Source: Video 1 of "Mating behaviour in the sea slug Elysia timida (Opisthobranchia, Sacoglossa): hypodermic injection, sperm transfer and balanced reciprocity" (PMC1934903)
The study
The authors paired wild-caught Elysia timida, a small (< 2 cm) simultaneously hermaphroditic sea slug from the Mediterranean, and recorded what each partner did and for how long, to describe mating and ask whether each partner's behaviour depends on the other's.

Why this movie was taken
It illustrates part of the basic description of mating. Two untreated adults of similar size were placed in a 100 ml glass bowl and watched through a stereo-microscope. Single view, natural colour, no markers. The body is opaque white; the mostly green upper surfaces of the parapodia (side flaps) owe their colour to chloroplasts from food algae. Spots on the head, pericardial prominence and lower parapodia are bright red in life but can look dark here. Male and female openings are separate: the penis lies under the right eye, the female opening at the front base of the right parapodium. The picture appears to be filmed off a monitor, and magnification differs between first and last frames. Playback speed, any cuts, time and scale are not stated.

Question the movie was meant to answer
How do the two partners move and position their bodies relative to each other during mating?

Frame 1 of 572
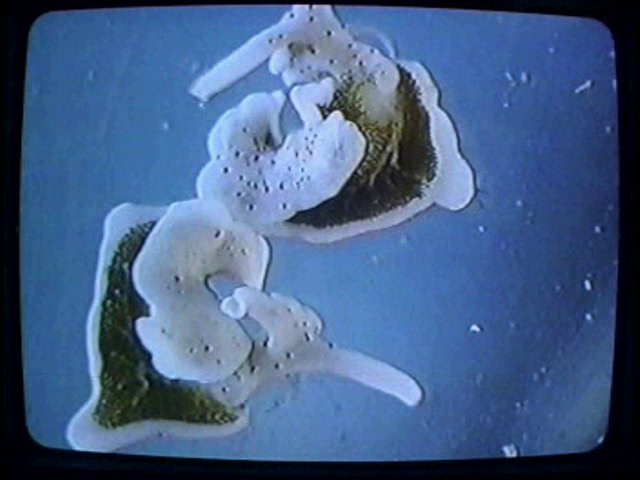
Two Elysia timida lie side by side, each a simultaneous hermaphrodite able to give and receive sperm. Each slug crawls on a ciliated, muscular foot, and its head carries two rolled rhinophores that sense chemicals and touch. The parapodia are muscular flaps; in Elysia generally, branches of the digestive gland run through them and their cells keep chloroplasts taken from food algae, which explains the dark, finely branched inner faces seen here. The flaps can fold over the back or spread open, changing both light exposure and access to the body.

Because the penis lies under the right eye and the female opening at the front base of the right parapodium, reciprocal mating should require the partners to bring their right sides together, head to flank. Sacoglossans are also known for injecting sperm through the skin, so other contact sites could matter. The movie asks how two bodies negotiate these positions.

At present the slugs touch only parapodium to parapodium, with their heads well apart and pointing in roughly opposite directions. Both have partly spread, ruffled flaps and extended rhinophores, so they appear active and undisturbed. I see no everted penis and no genital contact; this is probably an approach or a pause between contacts, but one frame cannot say which.

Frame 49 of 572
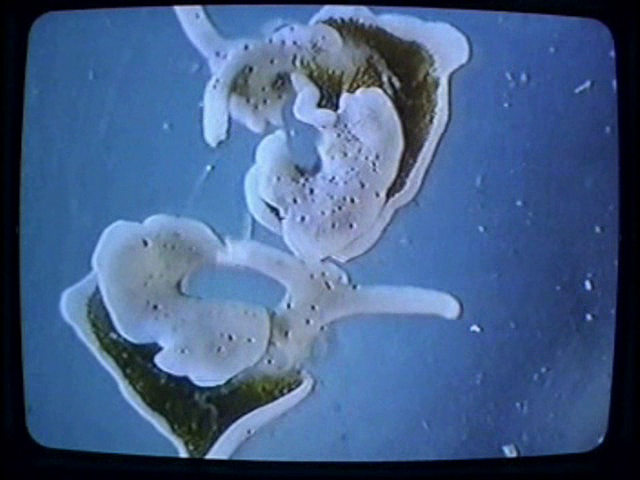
Both slugs are turning their heads in toward each other, and the lower one is now sampling its partner with a rhinophore. This flexible head tentacle uncurls, swings across, touches the spotted outer face of the partner's parapodium, then bends back and ends stretched beside its owner's own flap. Rhinophores generally carry touch and chemical receptors, so the brief contact probably helps recognise and locate the partner, although an incidental brush during turning would look similar.

The two bodies rotate in the same sense, which changes the contact: the near parapodia come apart, and the lower slug's head now meets the rim of its partner's flap. Pedal cilia probably provide the glide while body-wall muscles bend the head.

If this view is from above and unmirrored, the facing flanks are the left ones, so the right-sided genital openings are not yet aligned. I see no everted penis. The active turning and touching favour precopulatory manoeuvring over the pause I considered earlier.

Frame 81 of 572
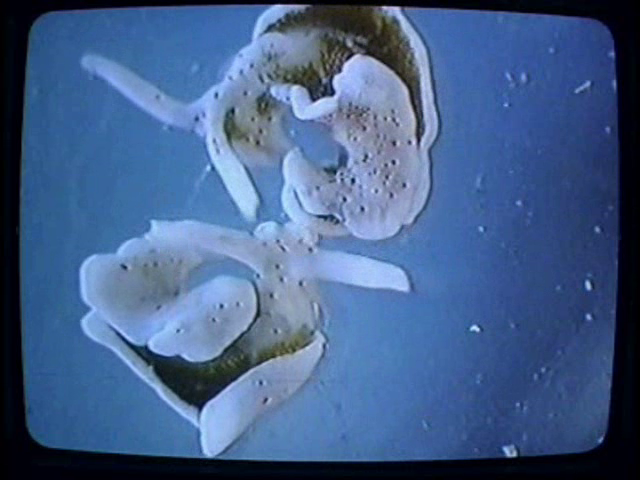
The slugs are closing head-first rather than drifting apart, with the lower one shifting from rhinophore sampling to probable contact with the front of its head. Its outer rhinophore first swings up along the edge of the partner's parapodium, then bends away as rounded lobes at the front of the head, probably the lips, come up against that edge. In gastropods generally the lips also taste and feel, so this may be close-range assessment. Gliding on the foot probably carries the body forward while local muscles aim each rhinophore.

The upper slug also turns its head toward its partner, and its near rhinophore now reaches almost to the other's head. Each animal keeps turning the same way, so the pair is beginning to circle. This could be coordinated through touch, though two slugs turning independently would look alike. The fine strands between them may be mucus. The lobes lie at the mouth rather than clearly under the right eye, so I would not call them a penis.

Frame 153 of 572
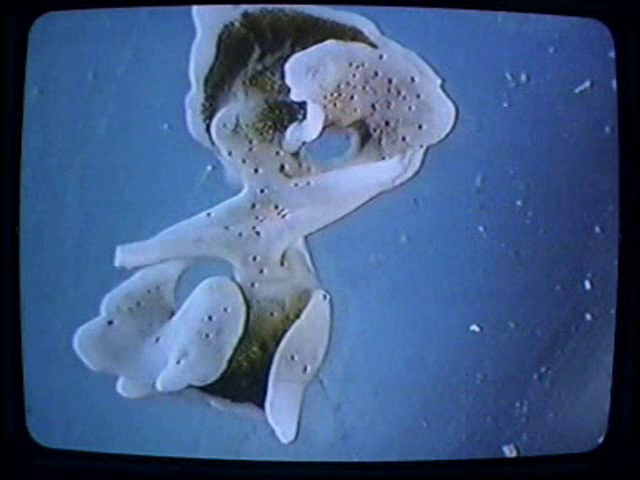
The two slugs have brought their heads together and now overlap face to face, turning the lower slug's one-sided probing into mutual contact. The lower slug first pushes its head against the partner's parapodium and lays a rhinophore along the rim. The upper slug then bends its head down onto it. Its near rhinophore touches the other head, curls back, then re-extends across the partner's rhinophore until the two lie almost parallel. Longitudinal body-wall muscles acting more strongly on one side probably bend the rhinophores, and fluid pressure probably helps re-extend them. The contact is probably chemical and tactile assessment, though simple crowding could also press the tentacles together.

Both bodies keep rotating in the same sense, which strengthens the case for circling but does not prove coordination. If the view is unmirrored, each slug is turning leftward from left flanks facing to head-on; further turning would bring the right-sided genital openings together. I see no everted penis, but the overlapping heads could hide one.

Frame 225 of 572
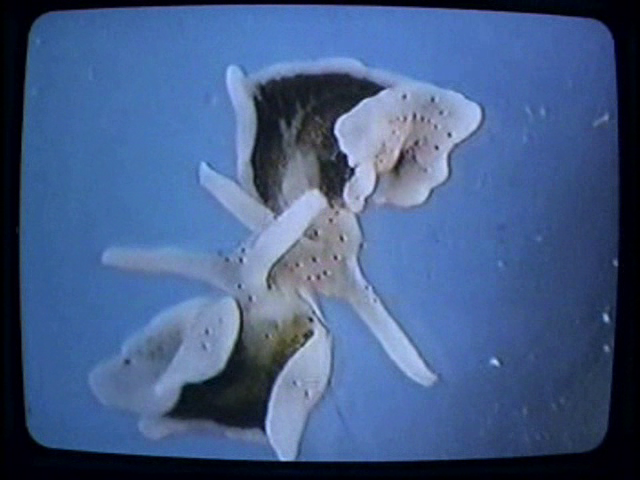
The slugs are now changing from head-on contact to a right-side-to-right-side position, the arrangement that should bring their genital openings together if the view is unmirrored and from above. The upper slug does most of the moving: its neck straightens and its head slides past the right side of its partner's head, ending near the front of the partner's right parapodium, where the female opening lies. The lower slug stays almost in place, its head settling along the upper slug's right side.

The parallel rhinophores separate first. The upper slug swings its left one outward, while its right one crosses the lower slug's right rhinophore and ends swept back. The lower slug's right rhinophore comes to lie across the partner's neck. This probably keeps touch and chemical contact during sliding, although passing heads could simply push the tentacles aside.

The earlier prediction of right-side alignment gains support. I see no everted penis, but the overlap hides the region under the right eyes, so insemination remains unproven.

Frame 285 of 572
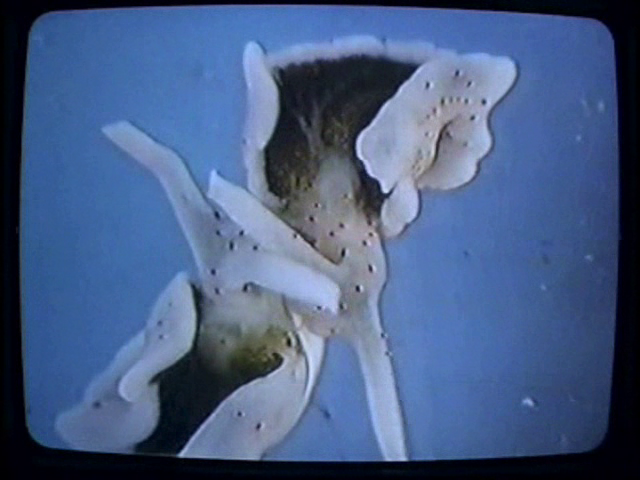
The pair now holds its right-side-to-right-side position and refines it, with the rhinophores moving more than the bodies. The lower slug's right rhinophore, which had lain across the partner's neck, bends at the tip, draws back over the partner's right rhinophore and re-extends in front of it across the partner's head, so the two uncross. The upper slug's right rhinophore briefly swings up, then settles back along its own body. Local muscle contraction and fluid pressure probably drive this. It may keep touch contact while freeing the heads, though the small shift of the bodies could pull the tentacles apart.

The outer (left) rhinophores swing forward and both necks line up more nearly antiparallel; the pair's apparent growth is mostly a magnification change. The upper slug's head stays against the front of its partner's right parapodium, close to the expected female opening. A pale strip there is probably the parapodium's folded rim; I cannot identify a penis or sperm transfer.

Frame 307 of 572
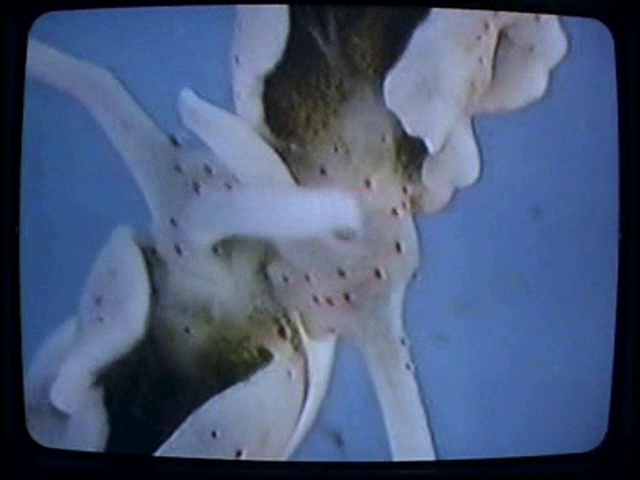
The slugs hold their right-side-to-right-side position, and the main movement is now in the lower slug's right rhinophore. This swings back from the front of the partner's head toward its neck, so that it overlies the base of the partner's right rhinophore and uncovers more of the spotted head. The rhinophores therefore overlap again, and the uncrossing I noted was only temporary. Because the rhinophore blurs while the skin beneath stays fairly sharp, it is probably lifted off the partner, perhaps sampling water or clearing the way for the heads rather than pressing for touch.

The upper slug's left rhinophore swings outward, in, then partly out again, while its head stays beside the front of its partner's right parapodium. With the bodies steady while the tentacles keep moving, the pair seems to have settled into alignment yet still to be sensing actively. The larger appearance is mostly magnification. I still see no everted penis, and the contact zone remains partly hidden.

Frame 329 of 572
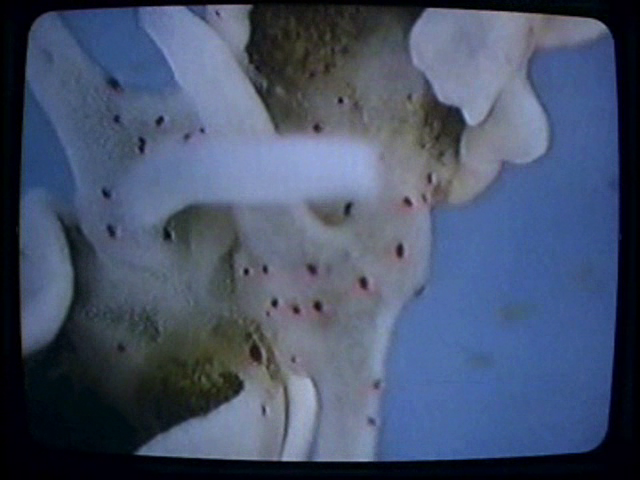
The upper slug turns its head in toward its partner and brings it onto the partner's right flank, so the pair is tightening its right-side alignment rather than just holding it. Once magnification is allowed for, the upper slug's front head spots come about a quarter nearer a dark oval at the front base of the lower slug's right parapodium, close to the expected female opening. Its head spots rotate about 11° to its own right, and the gap between the heads shrinks by about 15%. Most of the turn comes early. The lower slug's head turns only about 2°, so the upper slug does most of the work. Right-sided body-wall muscle probably bends its neck, though gliding on the foot could add to the advance.

The lower slug's right rhinophore stays arched across its partner's head and blurred even while hardly moving, which strengthens the idea that it is held above the skin. The upper slug's left rhinophore swings inward with its head and nearly meets the rim of its partner's right parapodium; the lower slug's left one straightens forward.

The dark oval could be pigment or an opening. I see no everted penis, and the contact seam could conceal one.

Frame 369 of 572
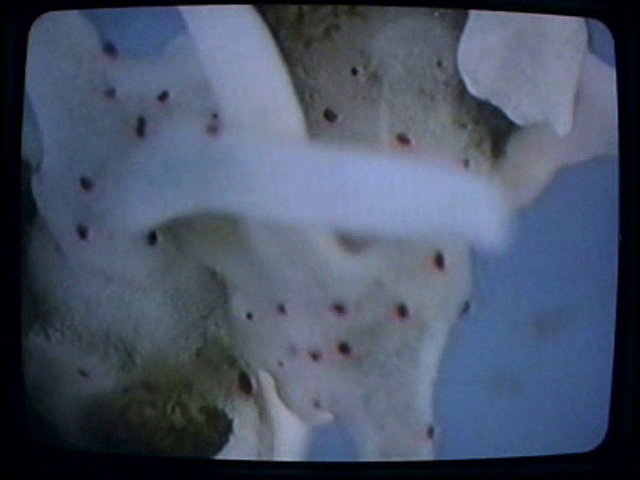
The pair keeps its right-side alignment while the upper slug's head makes a short advance along its partner and then draws back. Allowing for rising magnification, its front spots come about 8% closer to the dark oval at the front base of the lower slug's right parapodium until late in the interval, then end about 7% farther from it than at the start. The two heads also turn opposite ways as seen by their owners: the upper slug's about 10° to its left, back toward where it had been, and the lower slug's about 8° to its right, into the contact. The lower slug's eye nears its own parapodial base by about 8%. Bending and shortening of the necks by body-wall muscle explain this better than crawling. It looks like repeated adjustment near the expected female opening, though a changing head tilt could account for part of it.

The lower slug's right rhinophore lengthens early by more than the enlargement explains, then swings toward the front of the partner's head and reaches beyond its far edge. Fluid pressure could extend it, though a change of tilt would look similar.

The gap between the upper slug's left rhinophore and the partner's parapodium rim reopens. A small rounded bulge appears temporarily at the contact seam, but it carries a pigment spot, so it is probably head skin rather than penis.

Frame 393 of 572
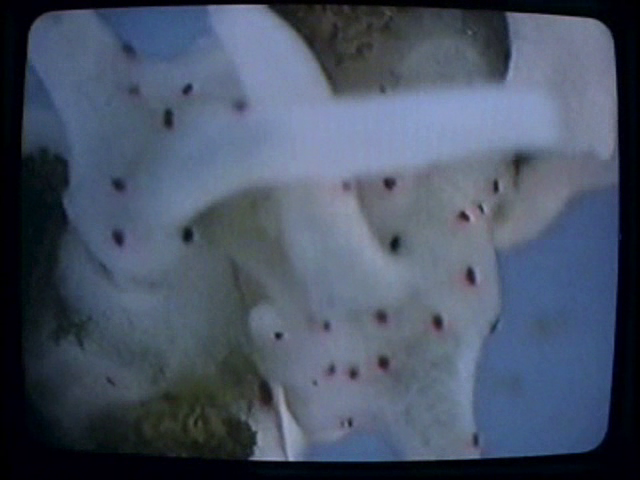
The pair keeps its right-sided alignment while the lower slug sweeps its right rhinophore back from the outer edge of its partner's head, across the neck, toward the left parapodium. Most of the swing comes early, then the tentacle stays nearly steady. Asymmetric muscle contraction at its base probably drives this; it may clear the head or sample another place.

The sweep uncovers a black spot without a red rim beside the base of the upper slug's right rhinophore, probably its right eye. A similar spot beside the lower slug's right rhinophore base is probably that animal's right eye. Both lie near the contact, supporting alignment of the male openings, though the areas beneath remain hidden.

The right margin of the upper slug's head spreads over its partner's folded parapodial rim, narrowing the visible strip. Yet spots farther in from that margin end about a sixth farther from the dark oval, so the head skin is probably flattening or unrolling rather than the whole head advancing. The small pale bulge at the seam returns and persists beside its pigment spot, which fits a head fold. I cannot exclude genital tissue, and no sperm transfer is visible.

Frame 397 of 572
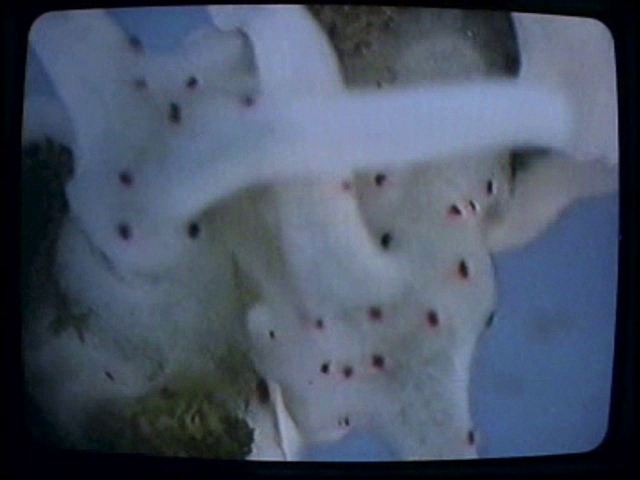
Without breaking their right-sided alignment, the slugs now press their heads closer together. The two spots taken as right eyes approach steadily, closing roughly a twelfth of the gap between them. Pigment spacing within each head barely changes, so this is real approach rather than magnification. Both heads contribute, while the dark oval at the lower slug's right parapodial base stays nearly fixed. Bending of the necks by body-wall muscle is therefore more likely than crawling, and it should bring the regions holding the penes nearer together.

The rhinophores mostly follow. The lower slug's right one reaches slightly farther across its partner, largely carried by its moving head. The distal part of the upper slug's right one shifts back toward its own body, exposing a folded edge; the advancing head may push it.

The pale bulge moves with its pigment spot, strengthening its reading as a head fold. I see no everted penis or sperm transfer.

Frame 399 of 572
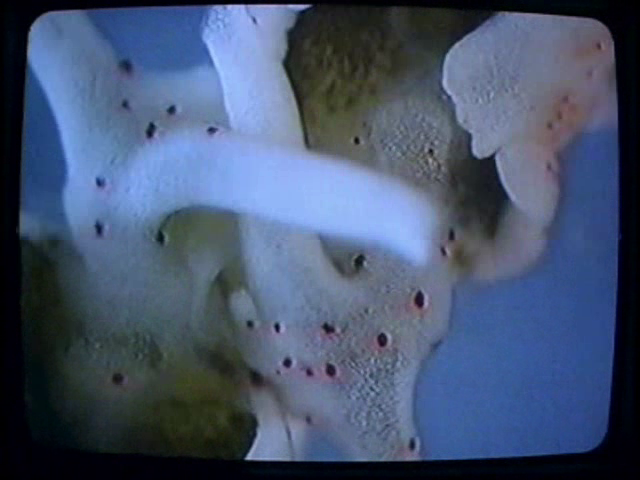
The slugs return in the same right-side-to-right-side alignment after what is almost certainly a cut: lighting, focus and posture all change in one step, then stay still. The position has therefore lasted or been regained, but how fast the animals moved cannot be read here.

Allowing for lower magnification, the two right eyes now lie farther apart, so the heads have not kept closing as in the last note. The upper slug's front head spots nevertheless lie nearer the dark oval at its partner's right parapodial base, close to the expected female opening. The lower slug's right rhinophore looks shorter and slants toward the front of its partner's head, probably through muscular shortening, though tilt could contribute.

A slender pale ridge now shows in the recess below and behind the lower slug's right eye, where a penis might emerge. It could equally be a neck fold exposed by the wider gap. I cannot trace it into the partner or see sperm transfer.

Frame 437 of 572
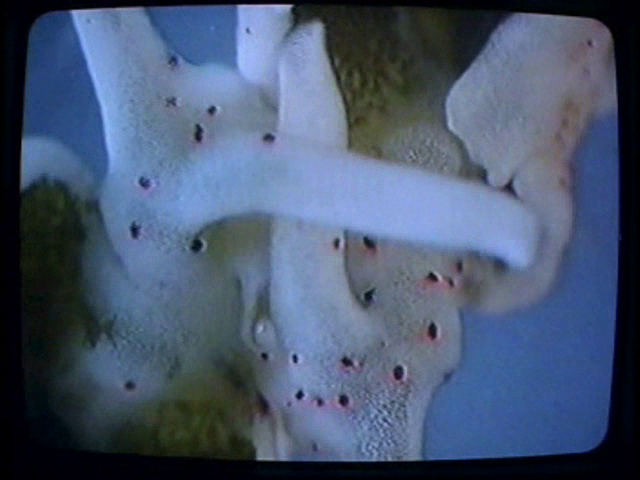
The slugs keep their right-side alignment while the lower one bends its head in toward its partner, reversing the wider spacing seen after the cut. Nearly all of the approach comes in the second half, when the gap between the right eyes shrinks by about a tenth. The lower slug's eye keeps its distance from the dark oval at its own parapodial base but swings around it, so right-sided body-wall muscle is probably bending the neck rather than the foot crawling. The upper slug's head holds its place against that flap.

The lower slug first extends its right rhinophore, swings it toward the partner's neck, then lowers it until it reaches the far side of the partner's head, perhaps widening its sensory reach. The partner's right rhinophore later shifts back over its own body, perhaps pushed by the advancing head.

The pale ridge below the lower slug's right eye moves with that head and now nearly meets the pale bulge on the partner. It could be an emerging penis or a skin fold; I cannot see penetration or sperm transfer.

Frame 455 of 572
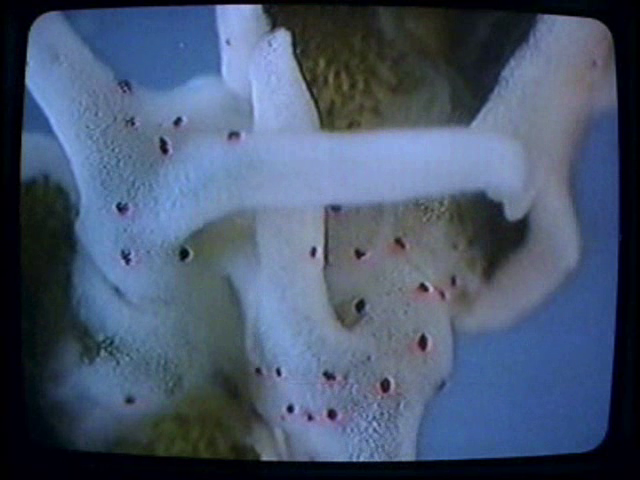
The slugs stay aligned right side to right side while the lower one turns its head about 11–14° to its left, reversing the inward bend just described. Its head spots rotate together around the right eye, and a new crease opens on the left of its neck, so left-sided body-wall muscle is probably contracting. The right rhinophore swings with it from the partner's head onto its neck and back, so it is mostly carried rather than aimed.

The gap between the right eyes hardly changes, because the upper slug's head edges after its partner, partly hiding the dark oval at the expected female opening. The upper slug also draws the front of its left parapodium outward, exposing the darker surface within, and the flap's scalloped edge comes into view just behind the rhinophore tip.

The pale ridge below the lower slug's right eye now reaches the partner: its tapering lower end lies along the pale bulge and curves under it toward the nearest pigment spot. Late on, ridge and bulge merge into one pale margin as the two nearest pigment spots crowd together. Two skin folds pressed together would look like this, and so might a partly everted penis lying against the partner; I cannot see penetration or sperm transfer.

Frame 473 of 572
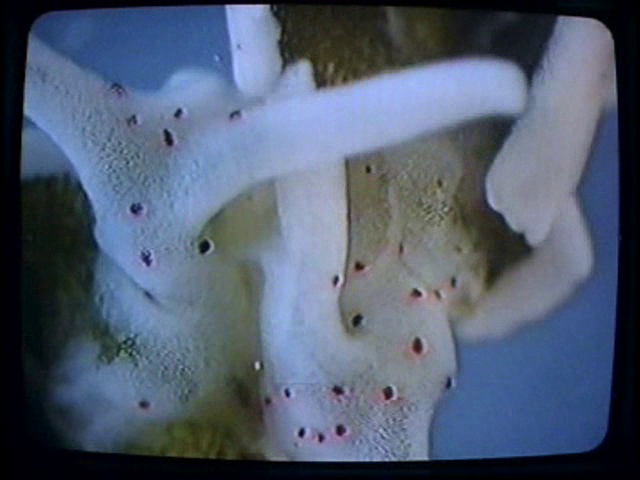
Both slugs now turn their heads leftward by several degrees while keeping right side to right side, so the pair rotates slightly around its contact zone. The lower slug turns about 8°, continuing its earlier bend, and the upper about 7°, with the spotted skin around both right eyes pivoting the same way. The eyes also come about 7% closer, almost all near the end. Uneven neck-muscle contraction probably drives this, possibly coordinated by touch.

The lower slug's right rhinophore swings about 15°, mostly late, so it is partly carried by the head and partly bent by its own base. It uncovers more of the partner's neck and stays at the left parapodium. The partner's right rhinophore shifts toward its own body and looks shorter, through contraction or tilt.

Early on, the tapering end of the pale ridge is lost from beside the bulge, which reappears alone with a bright wet highlight. What remains is a blurred pale patch between the area below the lower slug's right eye and the partner's neck. The ridge may have been drawn back, or the heads may have covered it. The easy separation favours surface contact over anchored penetration, but I cannot identify a penis or see sperm transfer.

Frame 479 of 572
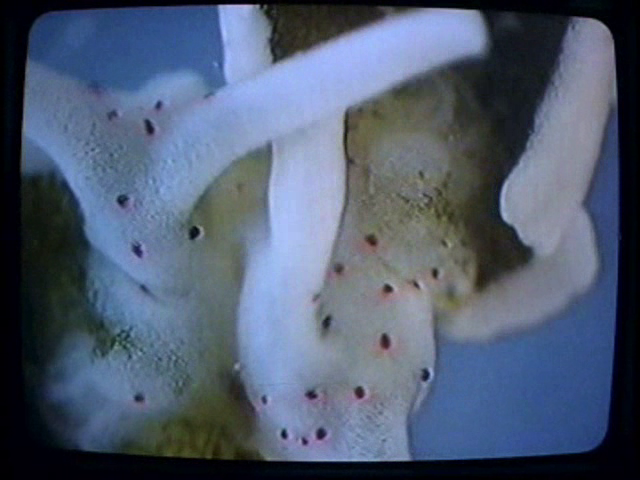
The upper slug now does most of the work of closing the pair, moving its head against its partner's right flank, near the expected female opening. Its head spots draw about 10% nearer the pigment spot on that flank, and the right eyes close by about 6%, while spacing within each head barely changes. The upper slug's left parapodial rim moves slightly the other way, so neck bending by body-wall muscle fits better than whole-body crawling. Both heads also turn about 4° further leftward, continuing the slow pivot.

The lower slug's right rhinophore swings back a little more than its head turns and its tip straightens, probably through local muscle action. This exposes more of a pale rounded swelling behind the partner's head, probably the pericardial prominence. A pigment spot on the neck there widens from a slit as its crease opens, consistent with the skin being stretched or tilted.

The recess between the heads narrows, but its pale ridge stays blurred; I cannot identify a penis or sperm transfer.

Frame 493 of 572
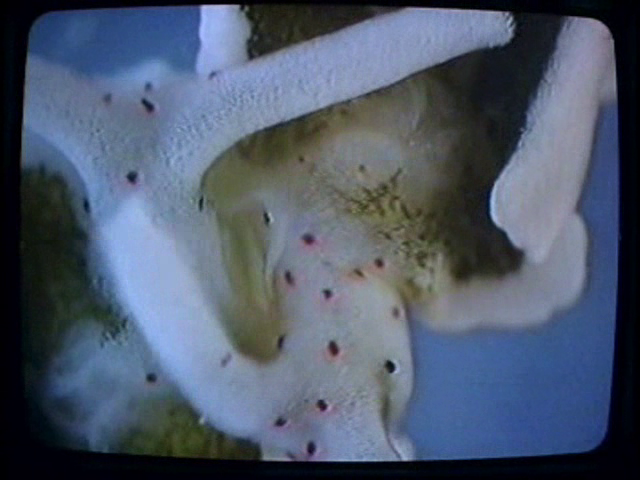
The upper slug now moves its right rhinophore from its own neck onto its partner's head. The tentacle first shortens and slips out from under the partner's right rhinophore, then sweeps about 40° past the partner's right eye and lies along the head behind it. Its owner's head turns only about 15°, so muscle at the rhinophore base must drive much of the swing, and my earlier view that the head merely pushed it aside is incomplete. This probably adds touch or chemical contact and clears the space between the heads.

Meanwhile the upper slug's head presses toward its partner's flank, its front spots coming at least a fifth nearer the pigment spot there. The lower slug also turns about 8° left, continuing the pivot, and the eye-to-eye gap holds.

The sweep exposes an olive, lengthwise-streaked groove edged by a thin pale fold, between the right eyes where the penes should emerge. It could be genital tissue or creased neck skin; I cannot trace an everted penis or see sperm transfer.

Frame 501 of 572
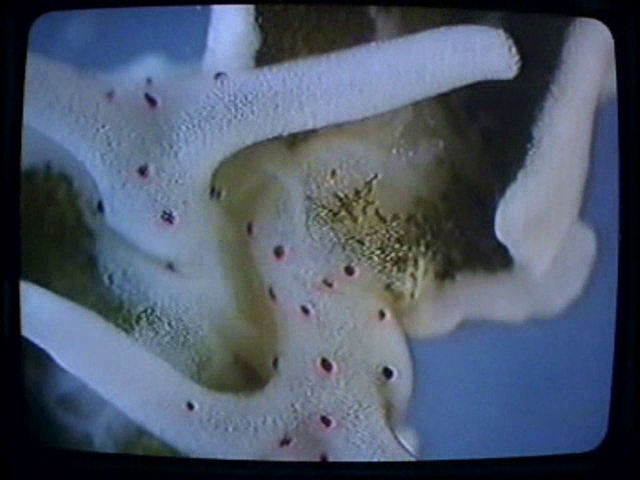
The upper slug keeps sweeping its right rhinophore in the direction just described, off its partner's head and across the neck. The tentacle swings about 25°, fastest early on and then settling, while its owner's head turns only about 9° leftward, so muscle at the rhinophore base still does most of the work. The sweep may shift sensing to a new area as well as clear the heads. It uncovers a pigment spot on the partner's head and granular skin with green beneath, probably chloroplast-bearing digestive branches.

The lower slug's head also turns left by about 6°, continuing the pivot, yet its right rhinophore swings slightly the opposite way, so here aiming is independent of the head.

The upper slug's neck bends in and narrows the olive groove by about a quarter, while its head slides forward, lengthening the eye-to-eye gap by about a tenth. The streaks in the groove fade as it closes. The thin pale fold does not vanish but leaves the groove's edge and flattens into a faint band on top of the upper slug's neck, beyond the nearest pigment spot. A band that spreads out along the neck like this is more likely a crease of its own skin than a penis from the partner. I see no everted penis or sperm transfer.

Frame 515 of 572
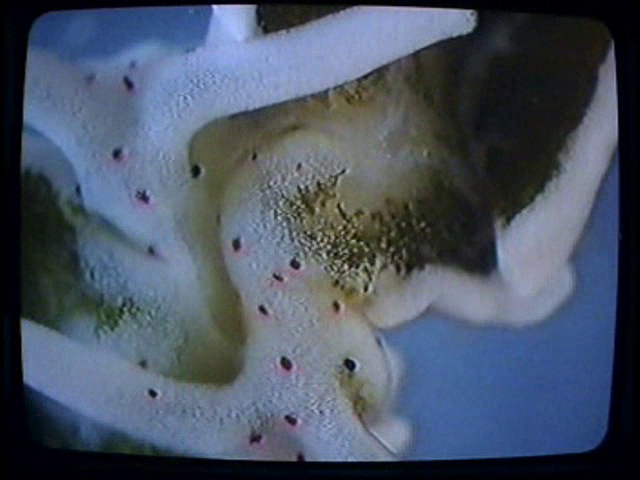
The upper slug now seems to roll its neck and head toward its partner, turning its right, penis-bearing side into the contact. Its right eye and a neighbouring edge spot slip out of sight, the spots on that side of its neck move toward the margin, and more of its left face shows. The lengthwise spacing of the neck spots grows about 5%, so the neck may also be stretching. Uneven body-wall contraction could do this, though pressing could simply fold the skin under. Leftward pivoting nearly stops in the lower slug and continues by only a few degrees in the upper.

The lower slug's right rhinophore swings about 4° forward, away from its partner's left parapodium, and that flap opens outward, exposing more dark, probably chloroplast-rich tissue. The two may be linked by lost touch, but that is a guess. The upper slug's right rhinophore continues its sweep by about 9°, uncovering another spot on its partner. I still see no everted penis or sperm transfer.

